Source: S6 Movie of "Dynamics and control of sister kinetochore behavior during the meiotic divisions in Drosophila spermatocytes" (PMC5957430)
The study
The authors film live Drosophila melanogaster spermatocytes in culture at high temporal and spatial resolution and track kinetochores to study how chromosomes behave in the two meiotic divisions.

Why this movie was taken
To test what microtubules contribute to chromosome movement in meiosis I. Colcemid, a microtubule inhibitor, was added to the culture (10 µM in the methods). The cell expresses Cid-EGFP (centromeres, green) and His2Av-mRFP (histone, chromosomes, shown magenta). The small yellow spheres and white lines appear to be software spots on kinetochores and their recent tracks; the caption does not explain them. Single panel; each frame is a maximum projection of 31 sections 500 nm apart, deconvolved, taken every 10 s. The printed clock (h:mm:ss) runs from 0:00:00 to 0:50:10. Scale bar 5 µm. The movie was identified from file order, caption and timing; no label in the frames confirms the drug treatment.

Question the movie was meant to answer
How do the chromosomes and their centromeres move and become arranged over time in meiosis I when colcemid is present?

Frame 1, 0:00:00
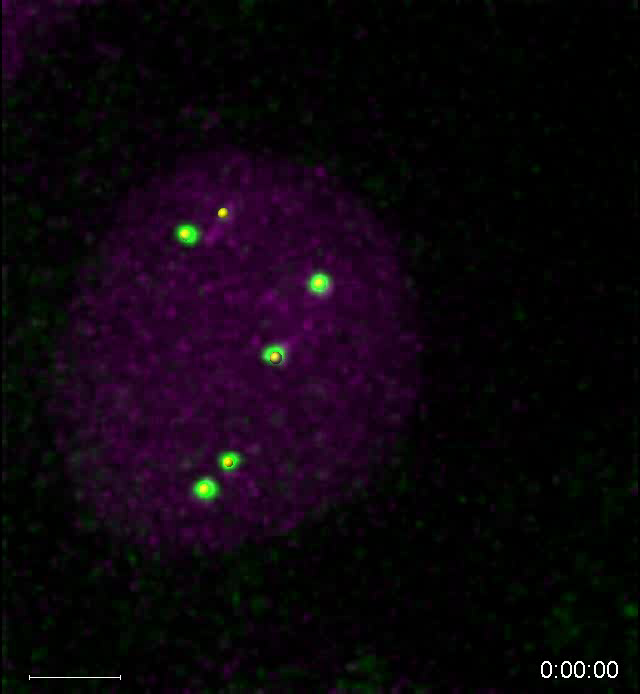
This is a *Drosophila* primary spermatocyte, apparently in late prophase I. Its nucleus is still a large round compartment about 20 µm across, filled with diffuse His2Av-mRFP. There are only faint denser patches near some centromeres, so the chromosomes have condensed little, and the sharp edge of the histone signal suggests the nuclear boundary still holds.

The cell carries four bivalents (XY, 2, 3 and 4). Male flies pair homologs without crossovers, using dedicated conjunction proteins. Each homolog's two sister centromeres normally sit together and act as one kinetochore, so up to eight Cid-EGFP spots are expected. Five are clear here, and a sixth is marked by software with little visible Cid signal; others may overlap or cluster. The spots lie in three loose groups across the nucleus, probably reflecting separate chromosome territories, with no common axis or plate.

Normally, after nuclear envelope breakdown, spindle microtubules capture the kinetochores and pull homologs toward opposite poles. Bivalents then biorient, align and separate in anaphase I. Colcemid binds tubulin and blocks polymerization, so the experiment asks which movements survive: condensation, and any diffusive or actin-driven motion, should not require a spindle. A single frame cannot yet show motion or any drug effect.

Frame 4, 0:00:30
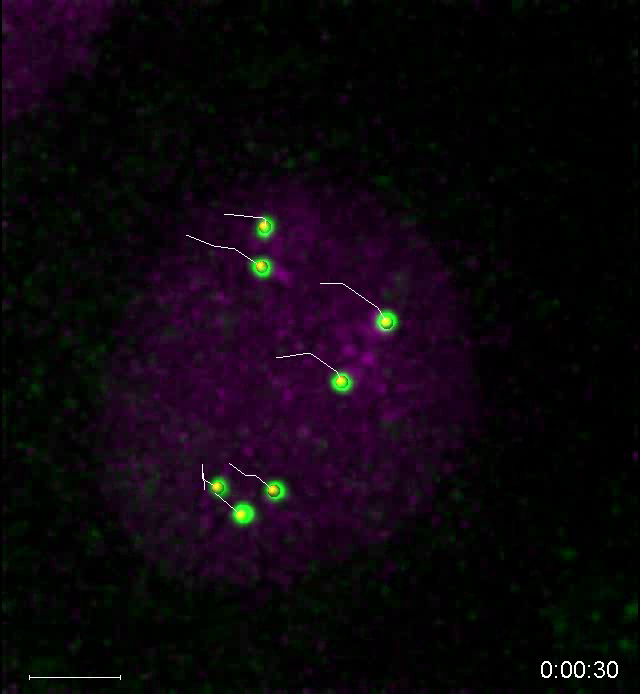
The whole nucleus is carried about 3 µm across the field, and its centromeres travel with it. The neighbouring nucleus shifts the same way, so most of the tracked displacement is probably drift of the cells or culture rather than kinetochores being pulled.

The chromosomes keep their three groups. The centromeres do not all shift equally: the two nearest the nuclear top swing around each other while staying about 2 µm apart, and the lower group lags. Slight nuclear rolling or local chromatin motion could explain this; nothing converges on poles or a plate.

Seven Cid-EGFP spots are now clear. The faint sixth has brightened, and another emerged dimly beside the lower pair, most likely because these centromeres moved into the imaged depth. Sister splitting is less likely, and that spot's first track segment is probably mislinked from its neighbour.

His2Av stays diffuse, with slightly denser patches beside the middle pair. The nuclear edge looks softer, but a depth shift could cause that, so envelope breakdown cannot be inferred.

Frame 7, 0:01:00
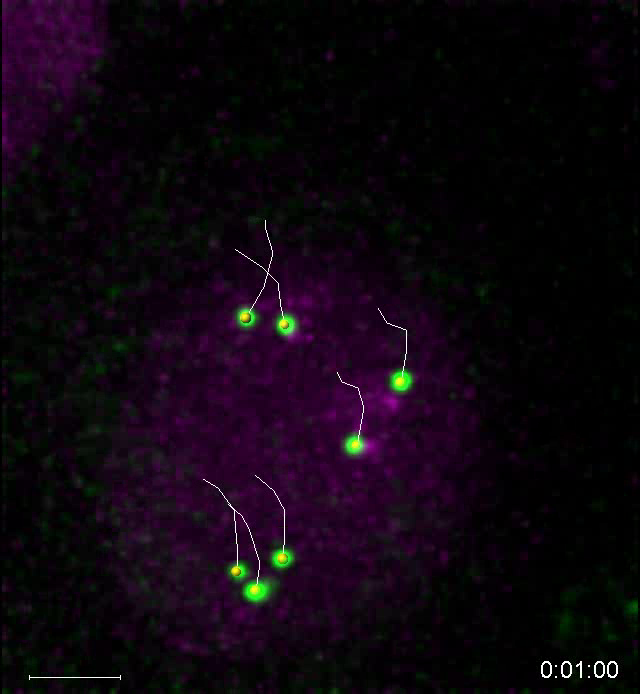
The nucleus is still being carried through the field, now about 3.5-4 µm in 30 s along a new heading. The neighbouring nucleus shifts the same way, so most of the tracked movement is still drift, not spindle pulling.

Beyond the drift, the two centromeres nearest the nuclear top keep pivoting around each other by roughly a quarter turn. They close from about 2.2 to 1.5 µm, then return to about 2.2 µm. That fits two centromeres loosely linked, perhaps homologs of one bivalent, on mobile chromatin. Rolling of the nucleus could also contribute, and nothing here requires microtubules. The middle pair moves almost as a unit, and the three groups persist.

The brightest lower Cid spot briefly resolves into two lobes, merges, then looks elongated. It probably holds two overlapping centromeres, which would bring the count to the expected eight; sister separation is possible but less likely.

The His2Av-dense patches beside the middle and upper centromeres strengthen, but most histone stays diffuse, so condensation remains slight. A faint histone haze now surrounds the nucleus while the level inside dips slightly. That may be the first soluble histone escaping through a loosening envelope, though movement in depth could add haze.

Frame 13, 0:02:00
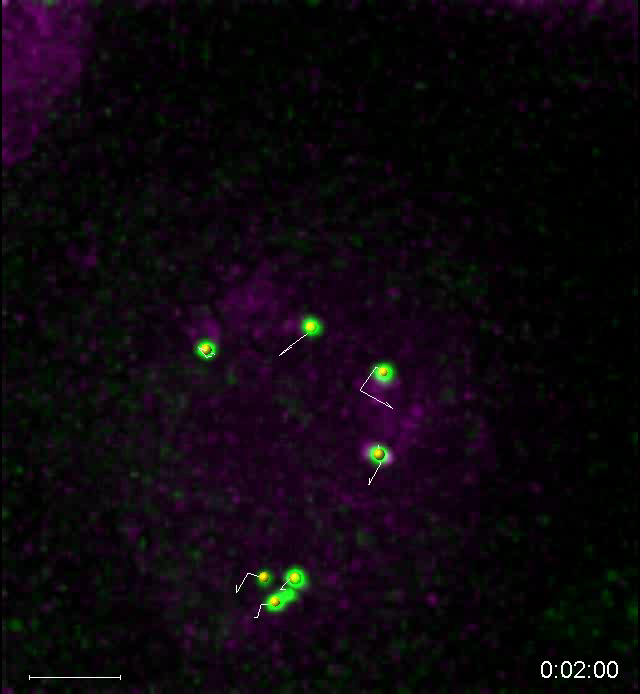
The nuclear envelope is probably becoming permeable now, because the nucleus is losing its free histone. Diffuse His2Av inside falls by about 30% in this minute and its once sharp edge dissolves into a haze, while the neighbouring nucleus stays bright. A simple depth shift or bleaching would not give that contrast so easily. The chromatin beside the upper and middle centromeres meanwhile condenses into brighter masses.

The nucleus has almost stopped drifting, so the centromeres' own movements stand out. The upper pair spreads from about 2.2 to 5.8 µm, quickly at first and then more slowly. The right-hand member is now nearer the middle pair than its former partner, which weakens the idea that the upper two are homologs of one bivalent. Tilt of the pair into the projection plane could account for part of this spread.

The middle centromeres swing around each other by roughly 35° but stay 4.2-4.5 µm apart, with dense His2Av between and beside them. That is what a single bivalent turning as a unit would look like. Residual microtubules, actin or chromatin motion could drive it; the frames cannot tell.

The bright lower Cid spot now remains two-lobed, supporting a count of eight centromeres. No poles or plate appear.

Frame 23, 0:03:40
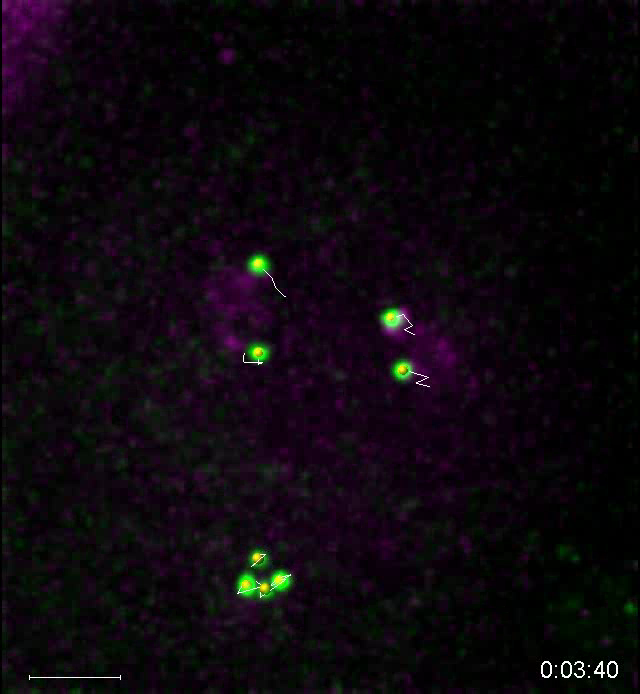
The cell has now most likely entered prometaphase I. The nucleus has lost about half of its diffuse His2Av since the movie began, and no nuclear outline can be followed, while the neighbouring nucleus keeps its histone. The envelope itself is not labelled, so its breakdown is inferred.

The chromatin territories have condensed into bivalents that turn and settle independently. The upper two centromeres pivot together by about 75-80°, with roughly half of that turn in the first 20 s. Their spacing falls from 5.8 to as little as 3.8 µm at 3:00, then recovers to about 4.8. They share a patch of dense His2Av and move well clear of the middle pair, so I was too quick to doubt that they belong to one bivalent.

The middle pair closes from 4.4 to about 3 µm within 50 s, then holds. Chromatin compaction or tilting could explain this without microtubule pulling.

The lower bright Cid spot merges again, then opens into two; with their neighbours they make four centromeres, eight in all, as expected for four bivalents with paired sisters. Chromosome 4 often shares a territory with XY until condensation parts them [PMC9359577]. This cluster also has the least dense chromatin, so it is probably XY plus 4, leaving 2 and 3 as the other pairs. No poles or plate form.

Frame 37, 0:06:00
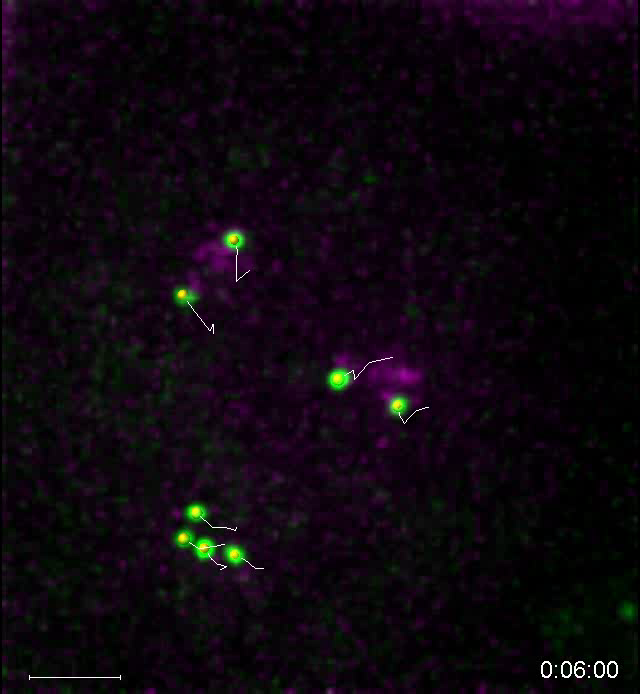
The bivalents keep turning independently, now clearly more than passive rolling. The upper pair stays steady for about a minute, then pivots by some 40° and narrows from about 5.2 to 2.7 µm by 5:30 before reopening to about 4. The middle pair turns about 55° in the opposite direction, mostly in the last minute. One rigid in-plane rotation cannot produce both.

The middle bivalent also moves away from the upper one (about 8 to 11 µm) and closer to the lower cluster. Its centromeres open from 3 to about 4 µm within 30 s, so compaction poorly explains their earlier closing; tilting or elastic chromatin fits better. Each pair keeps dense His2Av beside it, with a tighter patch at the middle pair, consistent with continued condensation.

The lower four centromeres loosen into separate spots, spanning about 3 µm, firming the count of eight. A late 1-2 µm shift shared by the upper and lower groups is probably drift. Still no poles or plate appear; residual microtubules, actin or chromatin motion remain possible drivers.

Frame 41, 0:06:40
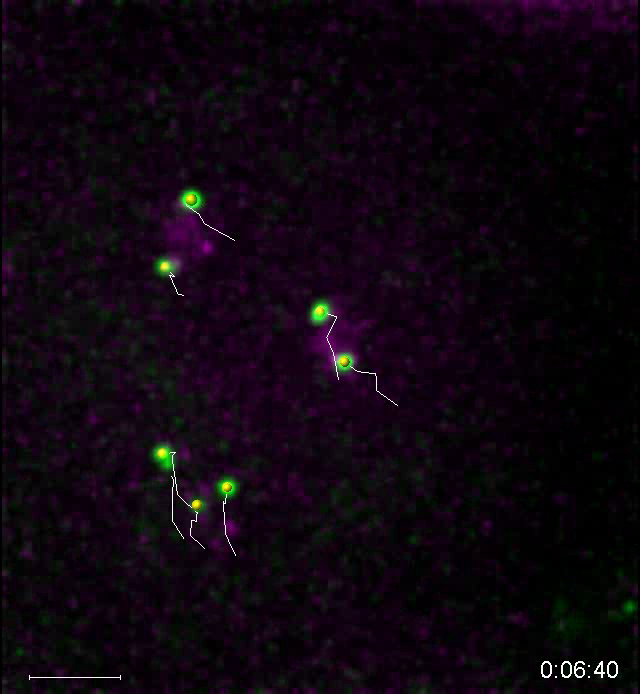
The lower cluster now resolves into what look like two bivalents. Its four centromeres sort into two pairs, whose midpoints part from about 2.1 to 3.3 µm; within the left pair the two Cid spots then nearly merge. If this is XY plus chromosome 4, as guessed earlier, all four bivalents are now distinguishable.

The other two bivalents keep turning in opposite senses. The middle one swings about 40°, mostly in two 10 s steps, while its centromeres narrow from 3.6 to 3 µm with His2Av-dense chromatin between them. The upper one turns about 20°, nearly all in the first 10 s, and stays near 4 µm. Homologs evidently remain linked, as male conjunction proteins would ensure.

All groups also shift 2-4 µm the same way, but the neighbouring nucleus hardly shifts with them, so this cell or its contents probably move on their own. With most free nuclear histone already lost, these are prometaphase movements of condensed bivalents rather than motion inside a closed nucleus. No poles or plate appear.

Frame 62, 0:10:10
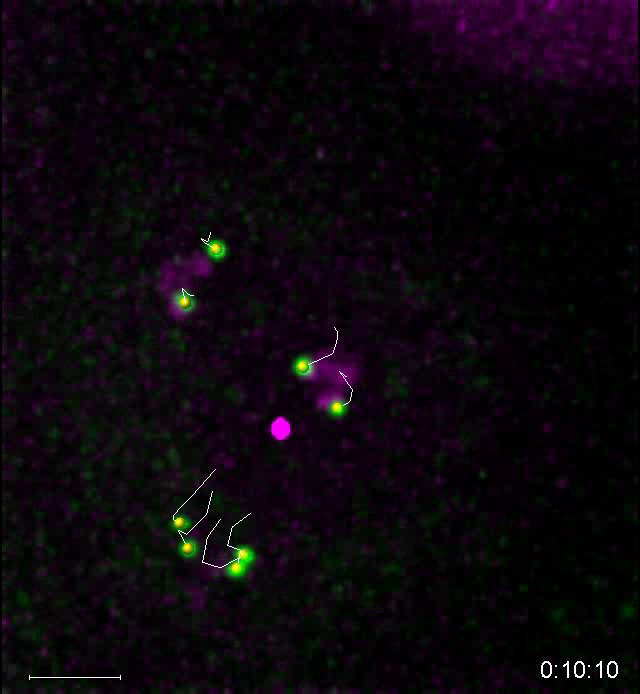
The bivalents tumble in prometaphase without orienting. They are now compact, and most of the little diffuse His2Av left in this cell fades further while a neighbouring nucleus stays full of it, as expected after the envelope became permeable.

The upper pair's centromeres close from 4 to 2.2 µm by 7:50, reopen to about 4.2 µm by 9:00, then settle near 3.4 µm. Their chromatin passes from one side of the centromere axis to the other, so out-of-plane rolling probably explains much of this. The middle bivalent swings about 50° one way, 75° back within 30 s, then 40° again, and its centromeres close briefly to 1.6 µm at 9:20. The lower four centromeres bunch, then separate into two pairs again.

In the last 30 s, the middle and lower groups shift about 2 µm together while the upper barely moves, which is not uniform drift. No lasting poleward direction emerges, but residual microtubules cannot be excluded.

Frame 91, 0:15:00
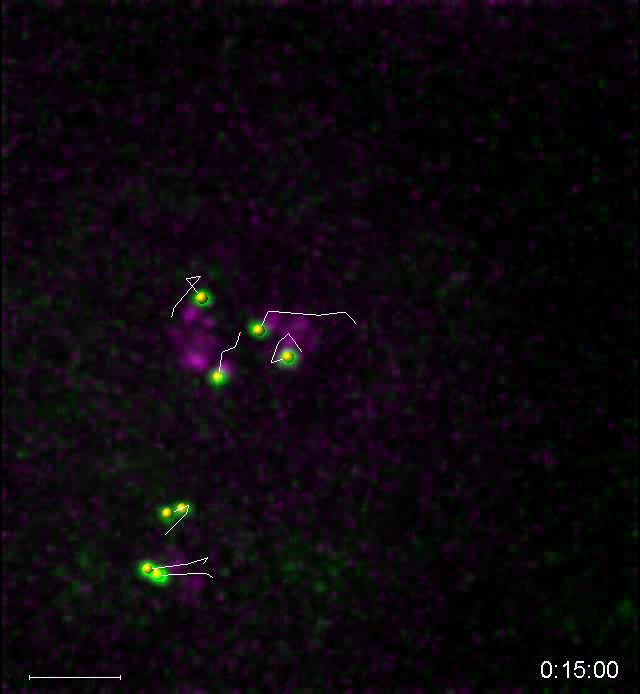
The bivalents still fail to align, but the motion is now livelier than passive jostling, and I suspect some residual microtubules. From 13:20 the upper bivalent turns steadily one way, about 220° in 100 s, while its centromeres stay 3.6-4.4 µm apart. The middle one turns roughly 100° the opposite way in the last 50 s: one centromere sweeps past its partner, covering nearly 3 µm in a single 10 s step (a tracking swap is possible).

In that minute the middle bivalent and the brighter lower pair also move several micrometres toward the same side, both centromeres leading and His2Av-dense chromatin trailing. This suggests force on kinetochores, with homologs facing the same way rather than bioriented. Rolling or cytoplasmic flow could mimic it.

The upper and middle bivalents, 8-9 µm apart until 12:40, come within 3.5 µm, mostly in the last 50 s. The lower two stay separate, each with closely spaced centromeres. All four therefore appear to hold their homologs together, and no stable poles or plate appear.

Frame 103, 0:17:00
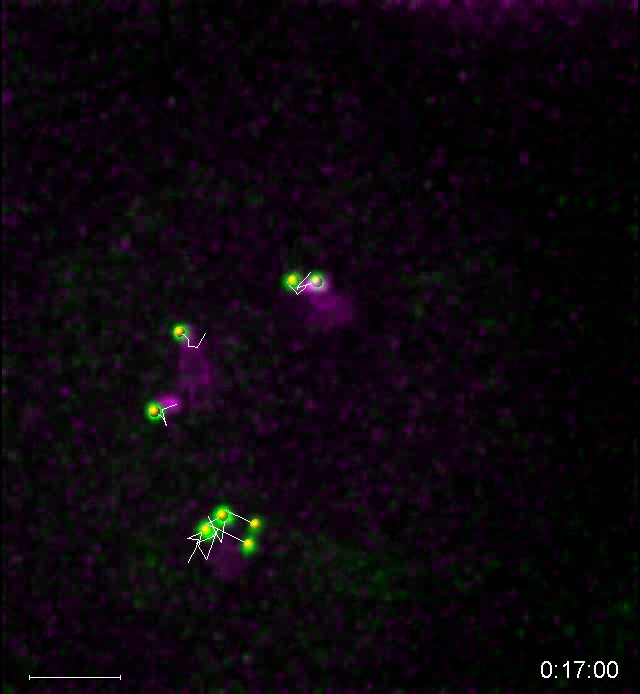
The bivalents are still being moved one by one, and nothing gathers them onto a shared axis. The upper and middle bivalents part again, from 3.5 to about 9 µm, so their approach was only a passing encounter.

The middle bivalent's centromeres travel about 3 µm together in the first 40 s. They then stay on one face of its chromatin, nearly overlapping from 15:50 to 16:50 before reopening to about 1.3 µm. Its chromatin lies ahead or alongside, not trailing, which weakens my earlier case for kinetochore pulling; flow or rolling fits as well.

The upper bivalent turns only about 30°, with its centromeres 3.9-4.8 µm apart at opposite ends of narrowing chromatin. That could be residual tension or simply a stiff, condensed bivalent seen side-on.

The lower pairs close in, line up as a row of four centromeres by 16:20, then bunch. In the last 10 s two of them jump about 2 µm sideways together, leaving the pairing ambiguous. No poles or plate appear, and nothing here shows homologs separating.

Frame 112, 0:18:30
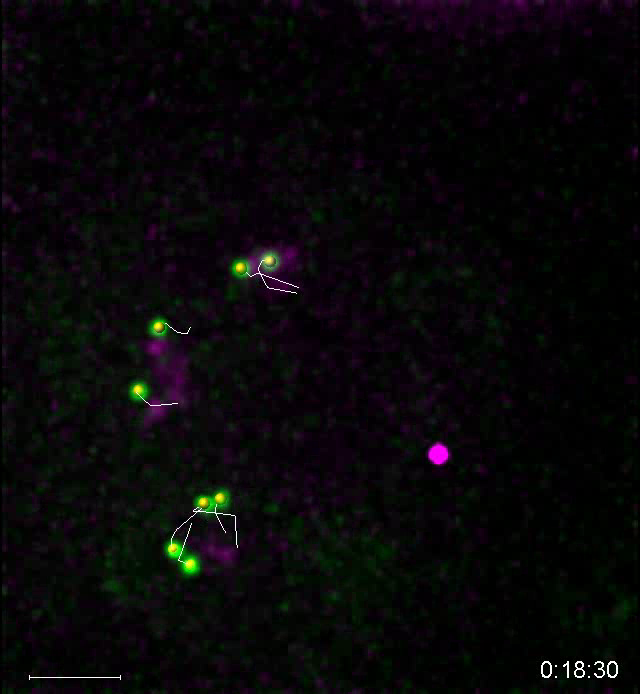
The centromeres of all four bivalents now mostly face the same side of the cell, with dense His2Av chromatin on the other side. One shared attracting site acting through residual microtubules might explain this, but centromeres could also simply be resting against the cell or nuclear periphery. Homologs are certainly not bioriented.

The middle bivalent, now farthest from the lower pairs, moves about 3 µm toward that side while its centromeres pivot around each other and lead their chromatin, which partly revives the case for kinetochore pulling. The other groups shift the same way by about 1-2 µm, so drift may contribute.

The lower centromeres bunch, then by 17:40 sort into two close pairs, settling the recent ambiguity. The pairs wheel around each other by roughly 100°, mostly within 20 s, and part from 2.7 to 3.5 µm. The upper bivalent's centromeres close from 4.6 to 3.6 µm, about half of that in the last 10 s, as its chromatin comes to extend beyond one of them; tilting or lost tension would fit. No homologs visibly separate.

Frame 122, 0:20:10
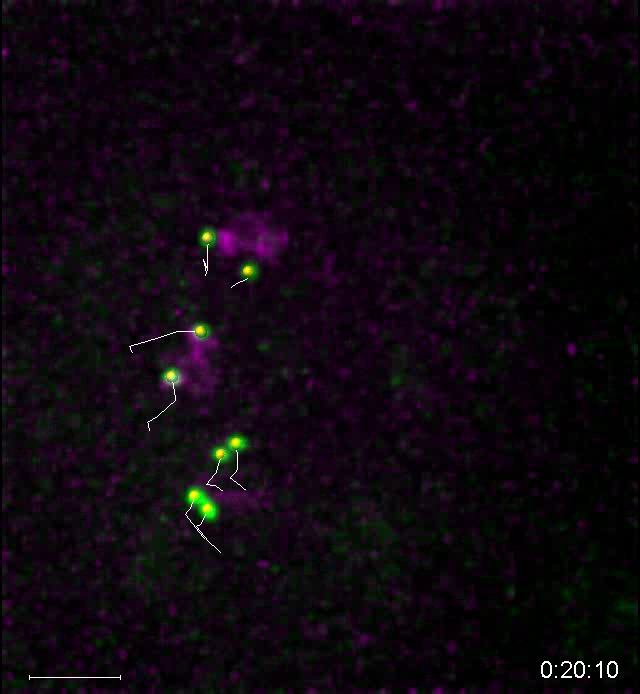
The four bivalents keep their common facing but are carried closer together, still without poles or a plate. Most centromeres remain on the same side of the cell, with visible His2Av-dense chromatin opposite.

The upper bivalent first shifts nearly 3 µm toward the lower pairs within 20 s, turning about 40°, and holds its centromeres 4.1-4.3 µm apart until 19:50. Both then move 2-3 µm back toward the chromatin side and the spacing falls to 3 µm. Moving chromatin-first argues against steady pulling toward the shared side; tilting or relaxed chromatin could explain the shortening.

From 19:00 the two lower pairs travel 3.5-4 µm in step toward the others, still about 3.3 µm apart. The neighbouring nucleus leaves the field the same way, so drift probably contributes, but the middle bivalent moves only about 1 µm. Cytoplasmic flow or residual microtubules could add the rest.

The middle bivalent's centromeres nearly meet, then open from 0.9 to 2.9 µm as they pivot; its homologs stay beside shared chromatin, so this is not separation.

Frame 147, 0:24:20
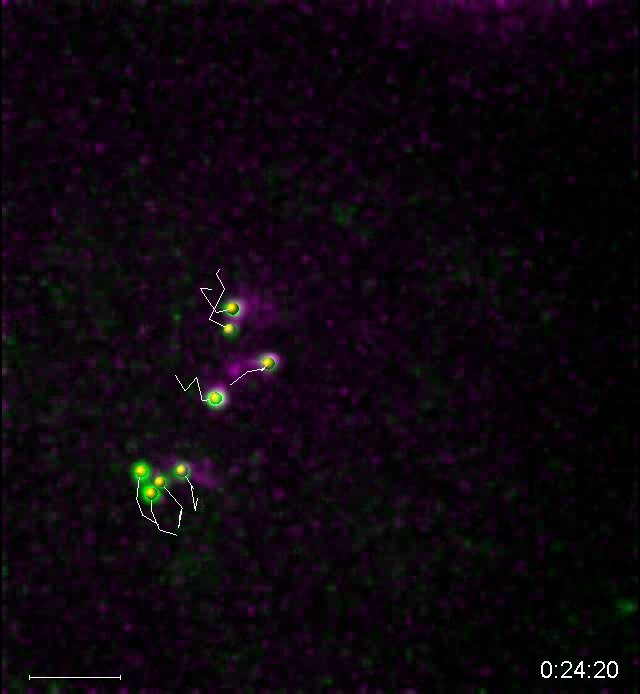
The bivalents are still moved separately, and their common facing, still clear until about 21:30, breaks down, weakening the idea of one steady attracting site. The earlier "upper" bivalent, now lying between the others, turns about 65° by 23:40, then about 40° back. Its centromeres first close from 2.9 to about 1.5 µm at 21:00, then stay 3.1-3.8 µm apart at opposite ends of dense His2Av chromatin. That resembles biorientation, but neither the spacing nor the axis holds, so stable opposing attachments are unlikely; tilting could also give the dip.

The earlier "middle" bivalent swings more than 100° by 21:40, then wavers. Its centromeres narrow from about 3 µm to 0.5-1.2 µm by the end, and its chromatin briefly lies on their opposite side at 23:00, as tumbling would produce.

The lower pairs wheel around each other, and their midpoints draw closer. In the last 40 s they and the earlier "middle" bivalent move about 2 µm toward each other, which uniform drift cannot explain; cytoplasmic flow, actin or residual microtubules could. No homologs visibly separate, and no poles or plate form.

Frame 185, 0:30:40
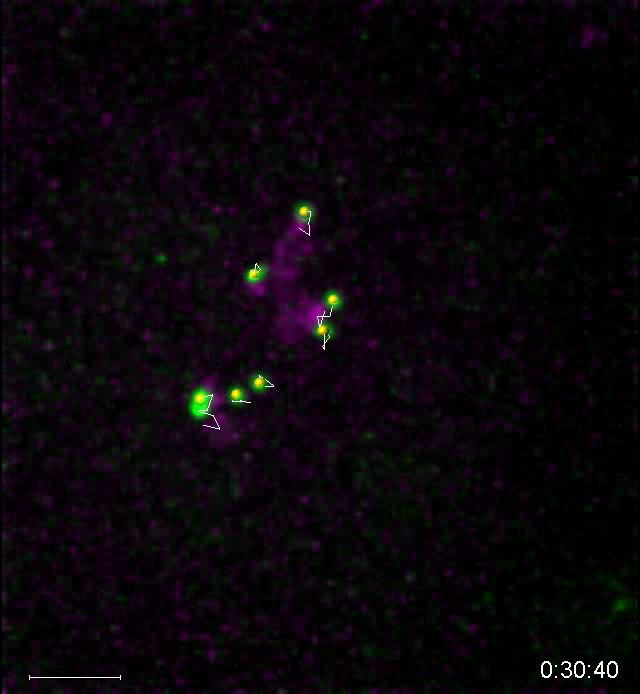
The two non-clustered bivalents are carried against each other, and their chromatin merges in projection without a plate forming. By 27:30-27:50 they lie side by side with parallel axes, their centromeres within about 1 µm of each other at both ends. They then part to midpoints 4.7 µm apart, with a continuous His2Av band between them. They may be touching or only overlapping in depth.

This contact makes centromere identities uncertain. Cid-EGFP brightness offers a guide: the "upper" pair is brighter than the "middle" pair before contact, and a brighter and a dimmer pair can be followed afterwards. On that reading the "upper" centromeres stay 3-4 µm apart almost throughout, ending at 4.4 µm. The "middle" ones open from about 1 to 2.9 µm by 27:20, nearly overlap at 29:40, then reopen to 1.7 µm, both facing the same side. That fits intact bivalents tilting, without lasting biorientation. Keeping the pairing suggested by position alone would put some partners 6-7 µm apart, so homolog separation is unlikely but not strictly excluded.

The lower four bunch, then re-sort into two pairs. The upper groups shift about 4 µm or more in company with the lower ones; the neighbouring nucleus recedes the same way before fading, so drift may contribute.

